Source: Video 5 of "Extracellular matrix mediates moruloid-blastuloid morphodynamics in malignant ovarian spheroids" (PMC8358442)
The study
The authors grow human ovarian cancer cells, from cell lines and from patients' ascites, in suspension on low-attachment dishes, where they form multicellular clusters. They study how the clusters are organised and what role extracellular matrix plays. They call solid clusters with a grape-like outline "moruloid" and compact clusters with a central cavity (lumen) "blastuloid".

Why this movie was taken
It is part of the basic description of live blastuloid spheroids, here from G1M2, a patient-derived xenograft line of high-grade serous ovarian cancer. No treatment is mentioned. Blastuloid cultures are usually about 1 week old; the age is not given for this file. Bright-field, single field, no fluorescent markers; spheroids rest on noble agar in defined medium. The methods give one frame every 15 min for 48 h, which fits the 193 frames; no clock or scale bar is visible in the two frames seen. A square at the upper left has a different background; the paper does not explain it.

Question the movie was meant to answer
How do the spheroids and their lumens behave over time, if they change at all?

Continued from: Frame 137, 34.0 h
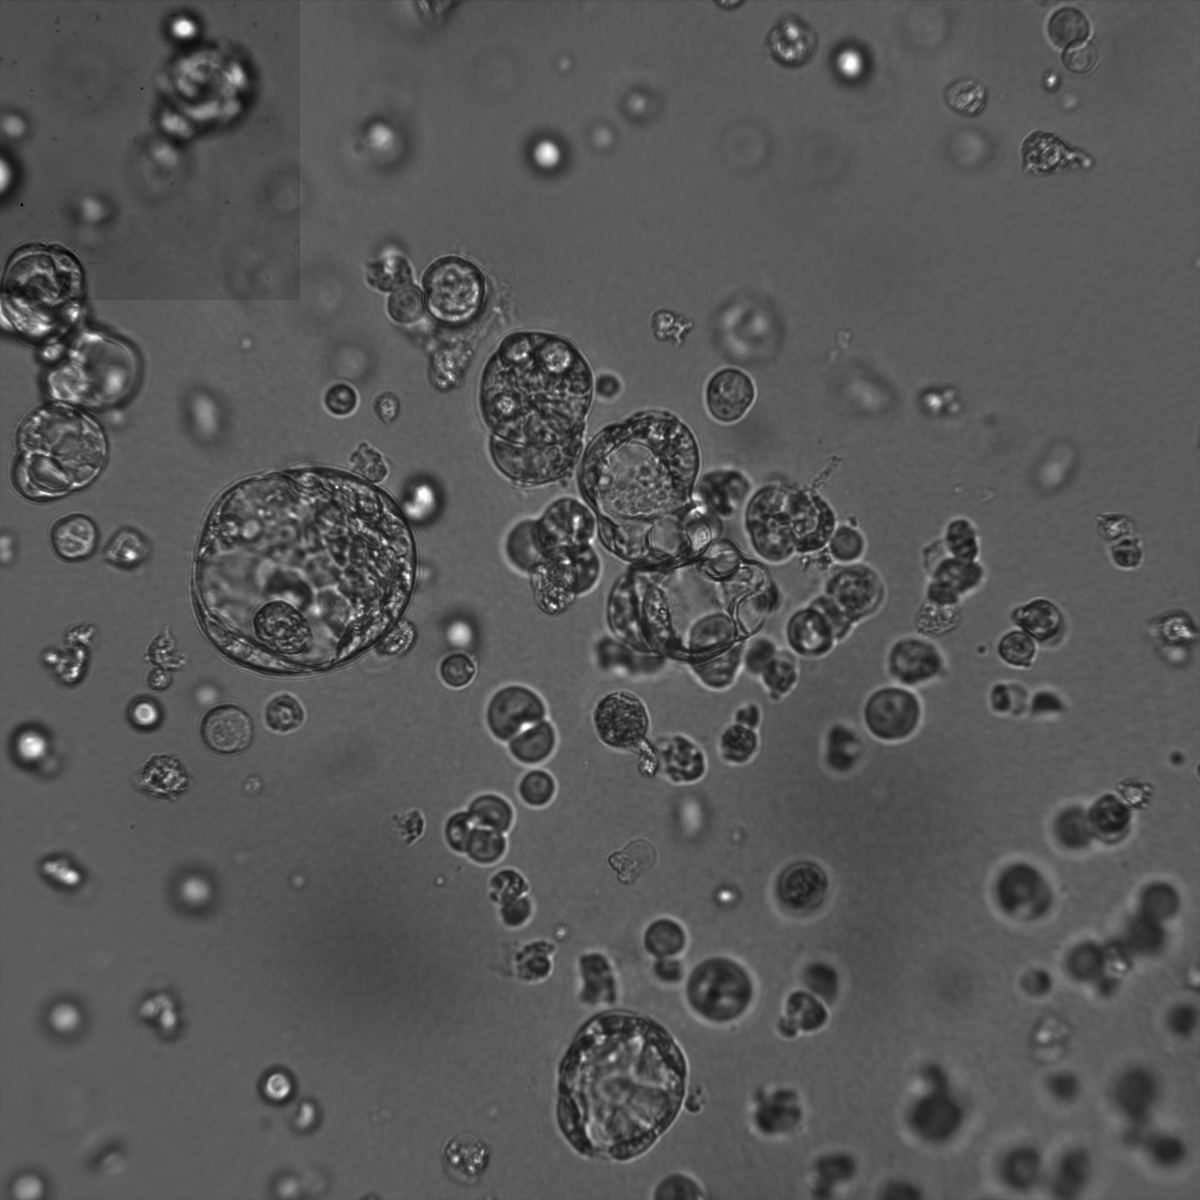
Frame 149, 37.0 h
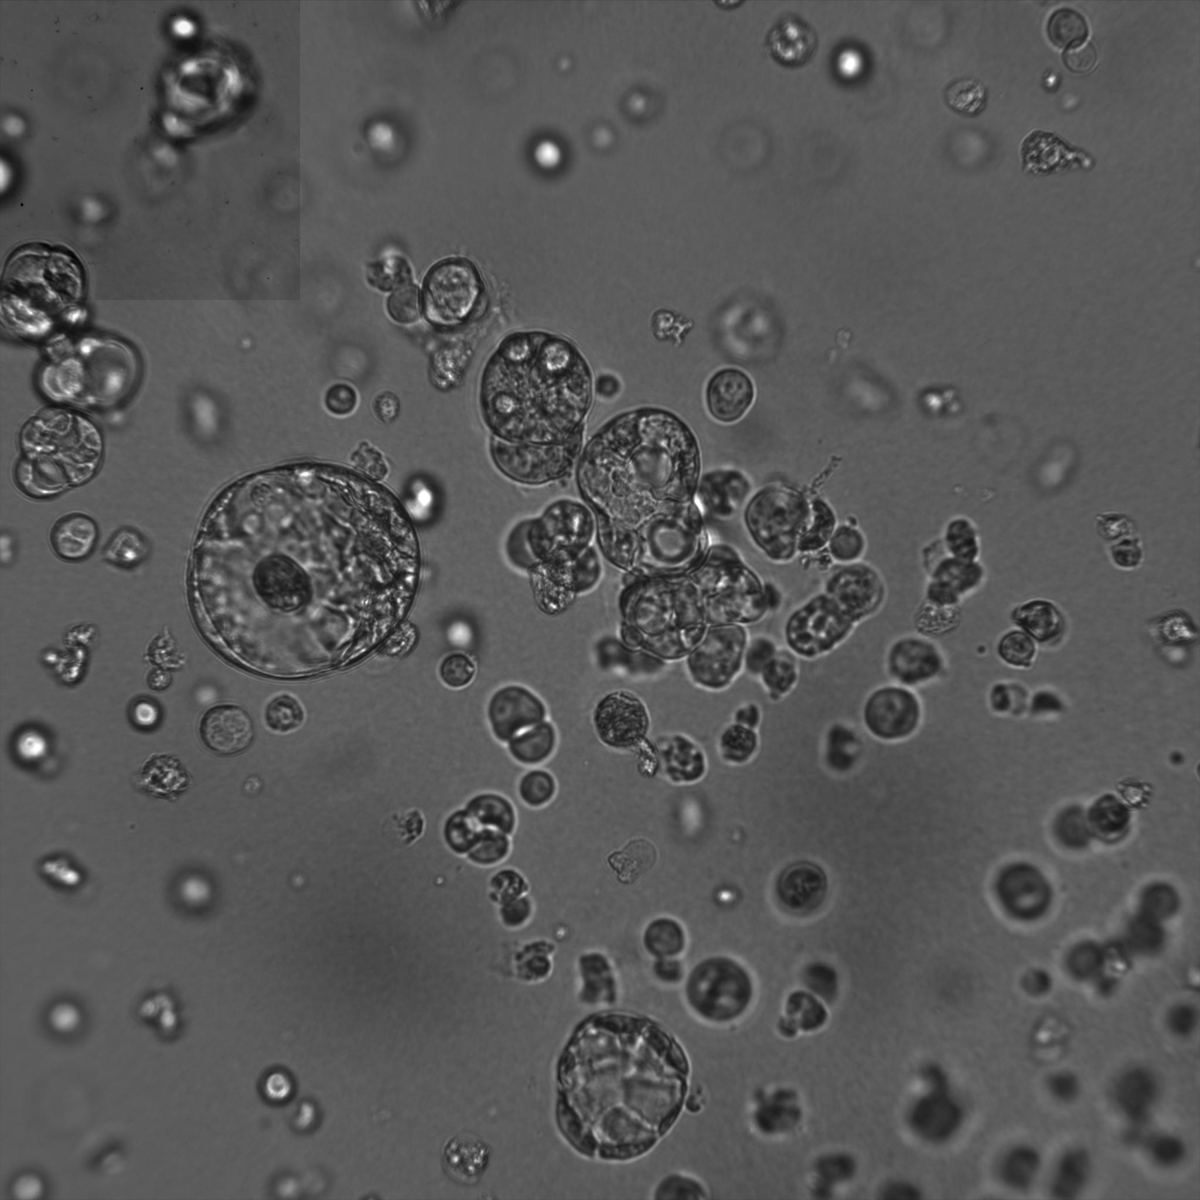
The central blastuloid empties, refills and empties again in three hours, while the large one leaks only slightly. The central one's crosswise cavity is still open at 34.5 h but shrinks and crowds by 35.0 h. It reopens by 36.0 h, and between 36.5 and 37.0 h gives way to crowded, lobed cells. A thin pouch bulges from its edge at 36.5 h and is gone with the collapse; this may be a weak spot in the wall. Repeated leaking and resealing is likely, with turning contributing.

The smaller partner, beside the grooved spheroid, keeps its size while two side-by-side clear compartments give way to a broader granular interior, and a round vesicle facing the central blastuloid enlarges. Local fluid pockets, or rotation, could explain this.

The large blastuloid creases along its rim and dips slightly around 34.8 h, then refills to end about 4% wider, so a small leak no longer empties it. Its compact inner mass stays near the wall until about 36.5 h, then lies nearer the centre by 37.0 h. The mass may have come loose in the lumen, or the whole spheroid may have turned. The lowest spheroid fills until 35.5 h, loses about 10% of its diameter by 35.8 h, and has partly recovered by 37.0 h.

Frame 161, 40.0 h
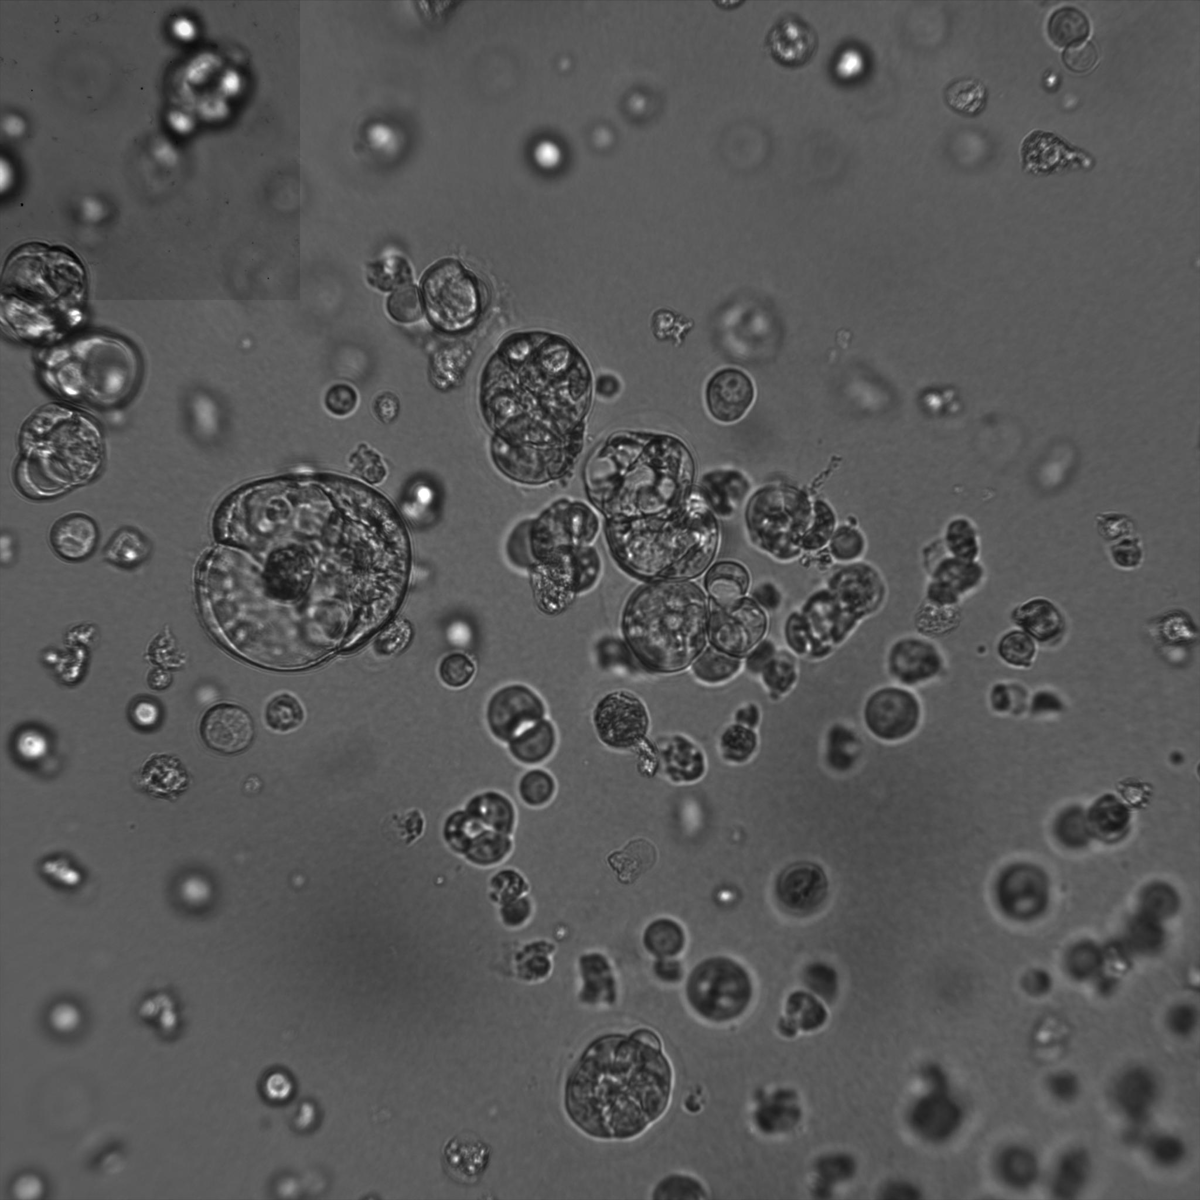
Three hollow spheroids now lose volume, each at its own time. The lowest spheroid fails most, between 38.0 and 38.5 h, becoming about 20% narrower and about 25% shorter. Its clear compartments and thin partitions give way to crowded cells, and by 40.0 h a rounded bulge sits on its edge with little recovery in size. This is its largest loss so far, so its earlier drops were probably partial leaks.

The large blastuloid loses about 7% of its diameter between 37.0 and 37.2 h, its rim creasing beside the attached clump, and regains about half of that by 38.0 h. It then folds sharply inward between 39.8 and 40.0 h, ending about 7–8% smaller across than at 37.0 h. Partial leaks with local wall contraction could explain both; its inner mass persists.

The smaller partner, beside the grooved spheroid, opens a broad clear cavity by 39.0–39.5 h, then crumples within 15 minutes, by 39.8 h. A faint, smooth arc remains outside the retracted cells, either matrix or thin wall. The central blastuloid below it rounds up from its lobed state, probably refilling, with clear vesicles alongside and no evident fusion.

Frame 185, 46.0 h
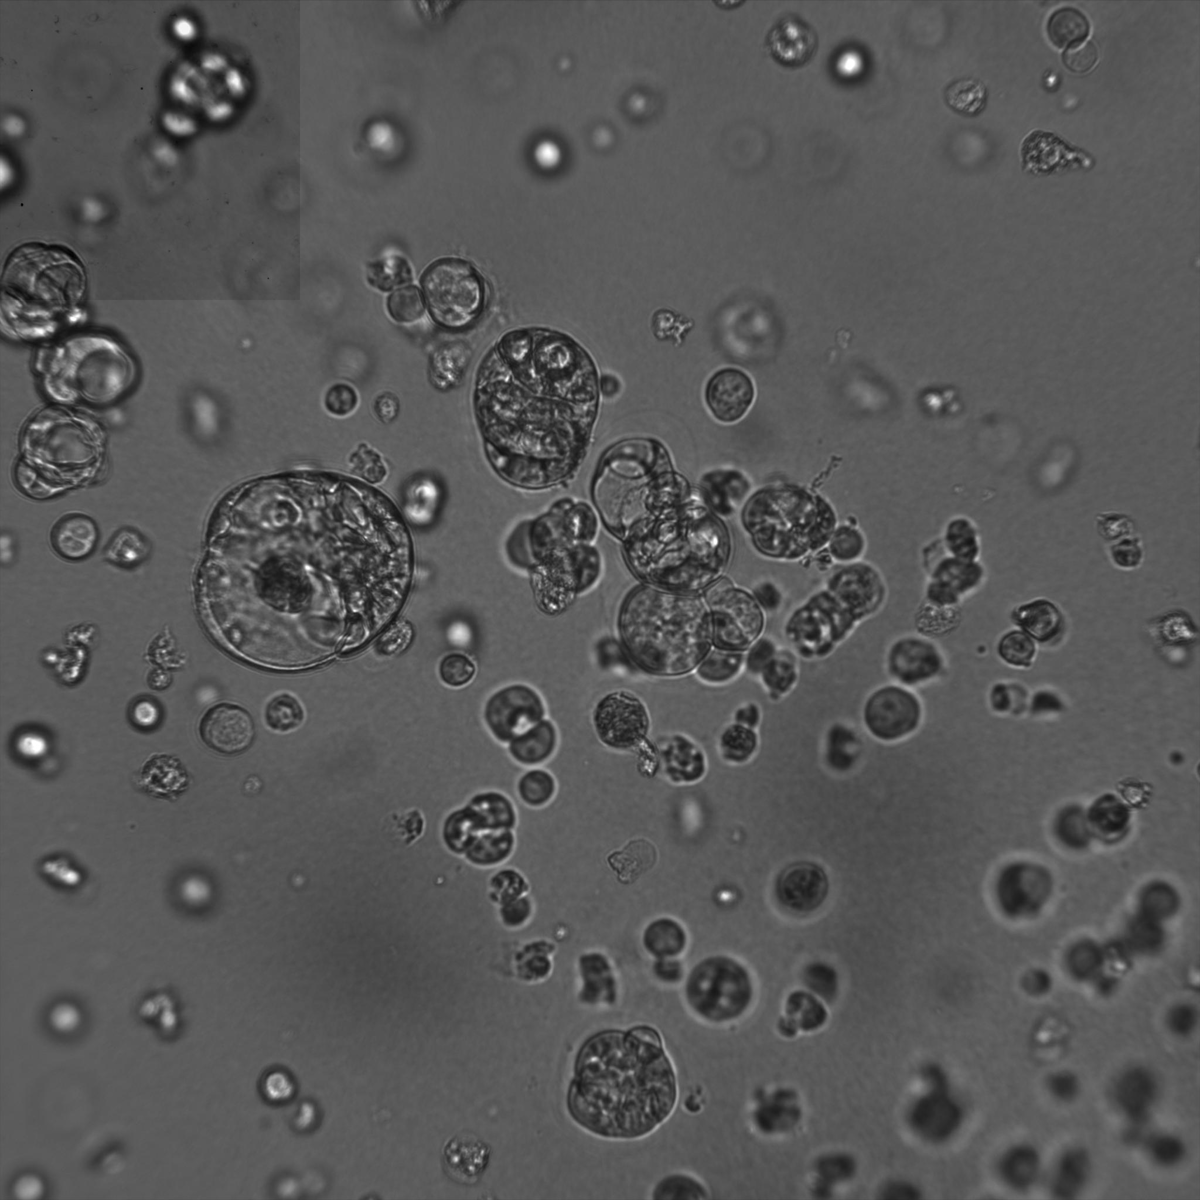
The hollow spheroids keep cycling on separate schedules. The large blastuloid loses its deep cleft and gains about 7% in diameter by 41.0 h, so the infolded wall had not failed for good. It then leaks and refills on a smaller scale: it drops by about 7% by 41.2 h, dips again near 42.5 h, and at 44.5 h folds deeply at two places before rounding up by 45.8 h. The lowest spheroid gains about 25% in width between 41.0 and 44.0 h as a clear cavity opens, then loses most of it between 44.2 and 44.5 h, so resealing after its largest loss was temporary.

The grooved spheroid stays divided until about 45.2 h, then widens by about 10% and its notch smooths out by 46.0 h, a second reversal that supports fluid uptake. Its crumpled neighbour, the smaller partner, has become lopsided by 41.0 h: a thin-walled, clear compartment bulges beside crowded cells, probably a surviving or resealed pocket, with a faint arc still outside.

In the central blastuloid, now the lowest member of this chain, a round side vesicle shrinks and disappears by about 44.0–45.0 h while the main body widens by roughly 10%, perhaps by merging, though turning could hide it. To its right, a spheroid and attached lobe now share one outline, possibly through compaction.

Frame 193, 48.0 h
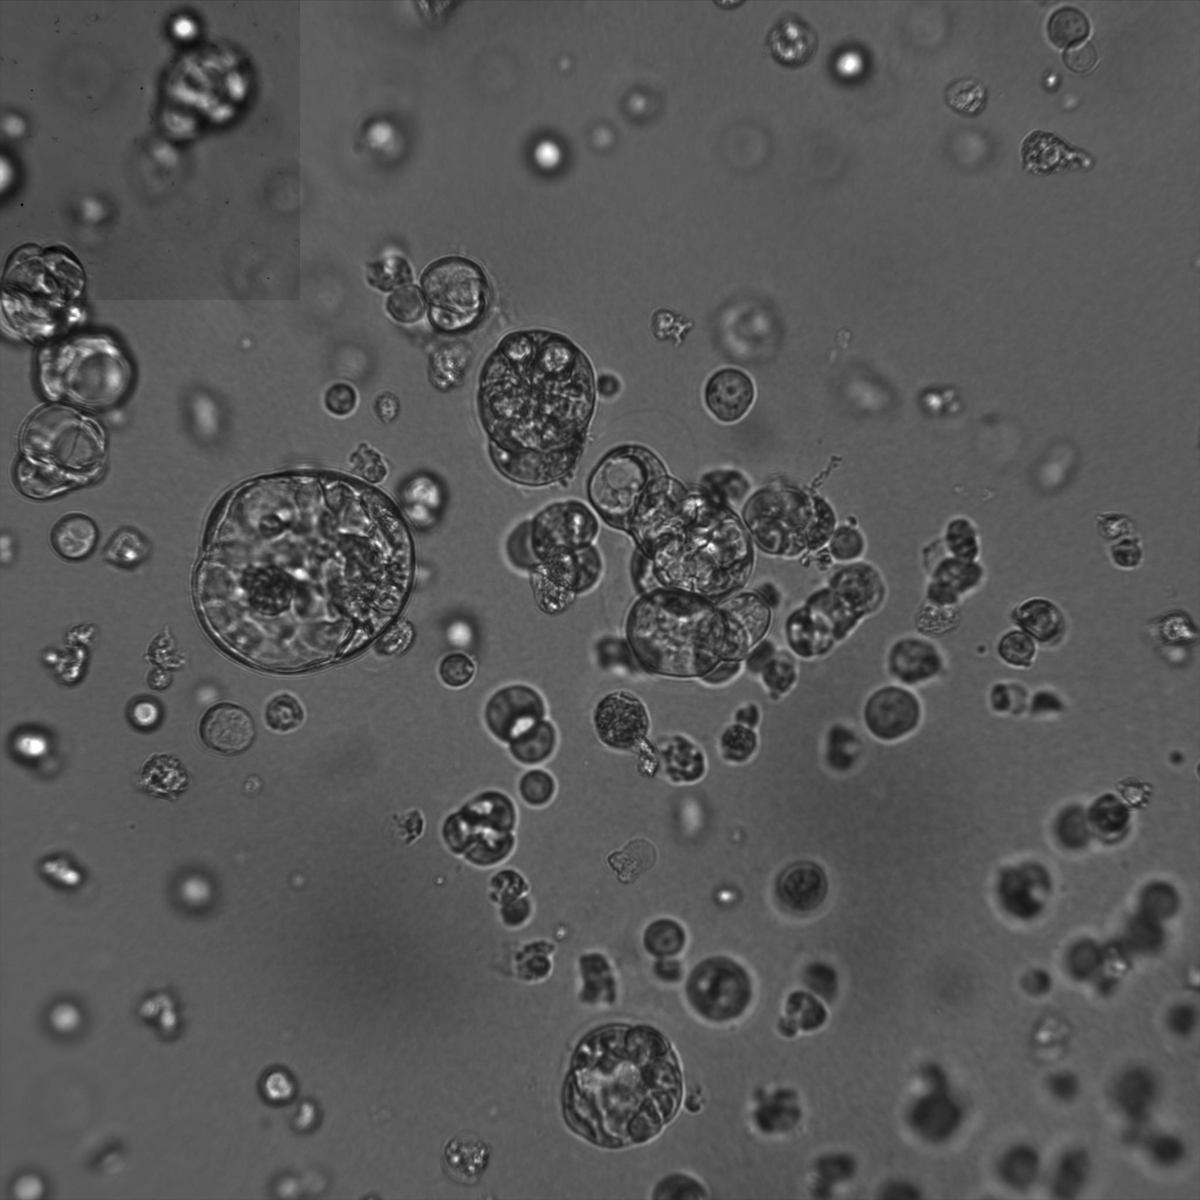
The spheroids are still filling and leaking out of step as the recording ends, so their lumens remain dynamic throughout these 48 hours. The grooved spheroid widens a little more until 46.5 h, then shrinks abruptly by 46.8 h, ending about 5% narrower than at 46.0 h with its lower lobe marked off again, a third reversal consistent with a partial leak. The lowest spheroid does the opposite, mostly after 47.0 h: it widens by about 10%, clear space opens inside and its edge bulge flattens into the outline, so its wall has probably resealed again. The large blastuloid ends near its earlier size, but its rim creases at two places around 47.0 h as it shrinks by a few percent, another small leak; its inner mass is still present.

In the chain, the smaller partner's thin-walled compartment shrinks to a smaller round vesicle on a neck of tissue, while the body below it widens by roughly 10%. Fluid may have passed between them, but separate leakage and filling, or turning, could look the same. The central blastuloid, at the bottom of the chain, flattens against that body, suggesting mutual pressure without evident fusion. To the right, a cleft again separates spheroid from lobe, which weakens the compaction I suggested at 46.0 h.

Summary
The blastuloids behave as leaky, pressurised sacs: a cell layer holds lumen fluid, loses it, reseals and refills. Later work on ovarian cancer blastuloids attributes their volume fluctuations to lumenal fluid influx and the state of cell-cell junctions (PMC12590526), which would fit, but bright-field shows neither. The large blastuloid first collapsed between 2.8 and 3.5 h, losing about a quarter of its width, and emptied again between 5.5 and 7.2 h. It then collapsed within single 15-minute intervals ending at 14.2, 19.2, 25.5 and 30.0 h, each time losing about a third to nearly half its volume if depth followed. Refilling took hours. After 34 h it leaked often but mildly, by about 4–8% in diameter, with folds at 40.0 and 44.5 h. The central blastuloid lost its fluid at 22.0–23.5 h, partly recovered and leaked repeatedly. The lowest spheroid cycled mildly until its largest loss at 38.0–38.5 h, refilled, and lost most of that again by 44.5 h. Single cells and many small clumps changed little, which argues against a culture-wide osmotic change. Touching spheroids pressed on one another without evident fusion.

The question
The lumens do change: they swell, collapse and refill repeatedly over 48 h, and neighbours keep separate schedules. The movie answers this clearly for behaviour. For the large blastuloid, the frames at 2.8–3.5, 14.0–14.2, 19.0–19.2, 22.5–25.5, 29.8–30.0 and 31.8 h show it best; the central blastuloid (21.8–23.8 h) and lowest spheroid (38.0–44.5 h) show it is not unique. The same paper's OVCAR3 blastuloid movie also shows sudden lumen loss in one spheroid while its neighbours stay full. The cause is answered only partly. Sudden shrinkage with a slackened wall makes fluid escape very probable, but no leak was seen directly, and contraction could start or amplify it. Turning and single-plane imaging obscure some internal changes.

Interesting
1. The large blastuloid does not fail at one fixed size. Its sudden collapses began at different diameters, yet after 34 h it reached a size at least as great as any of these and only leaked in small steps. The wall may strengthen, gain cells or vent early at weak spots; confidence is moderate. Test with volume imaging, junction and myosin reporters, and blebbistatin.

2. Faint arcs remain where walls have retracted, around the large blastuloid at 3.5–7.5 h and 30.0 h, and around the central blastuloid's smaller partner from 40.0 h. Blastuloids are reported to carry an outer matrix coat (PMC11949850), so cells may detach from their own shell, but thin wall or an agar imprint is also possible. Confidence is low to moderate. Test with live laminin or collagen IV labelling.

3. A compact inner mass is visible in the large blastuloid from about 23.5 h to the end, through the collapses at 25.5 and 30.0 h. Granules lie outside its rim after the collapses at 14.2 and 30.0 h, but some lined the rim before the later one, so they are at least partly residue; expulsion of lumen cells, a possible route of dissemination, is speculative. Test with nuclear and viability labels, a luminal dye and fast z-stacks.

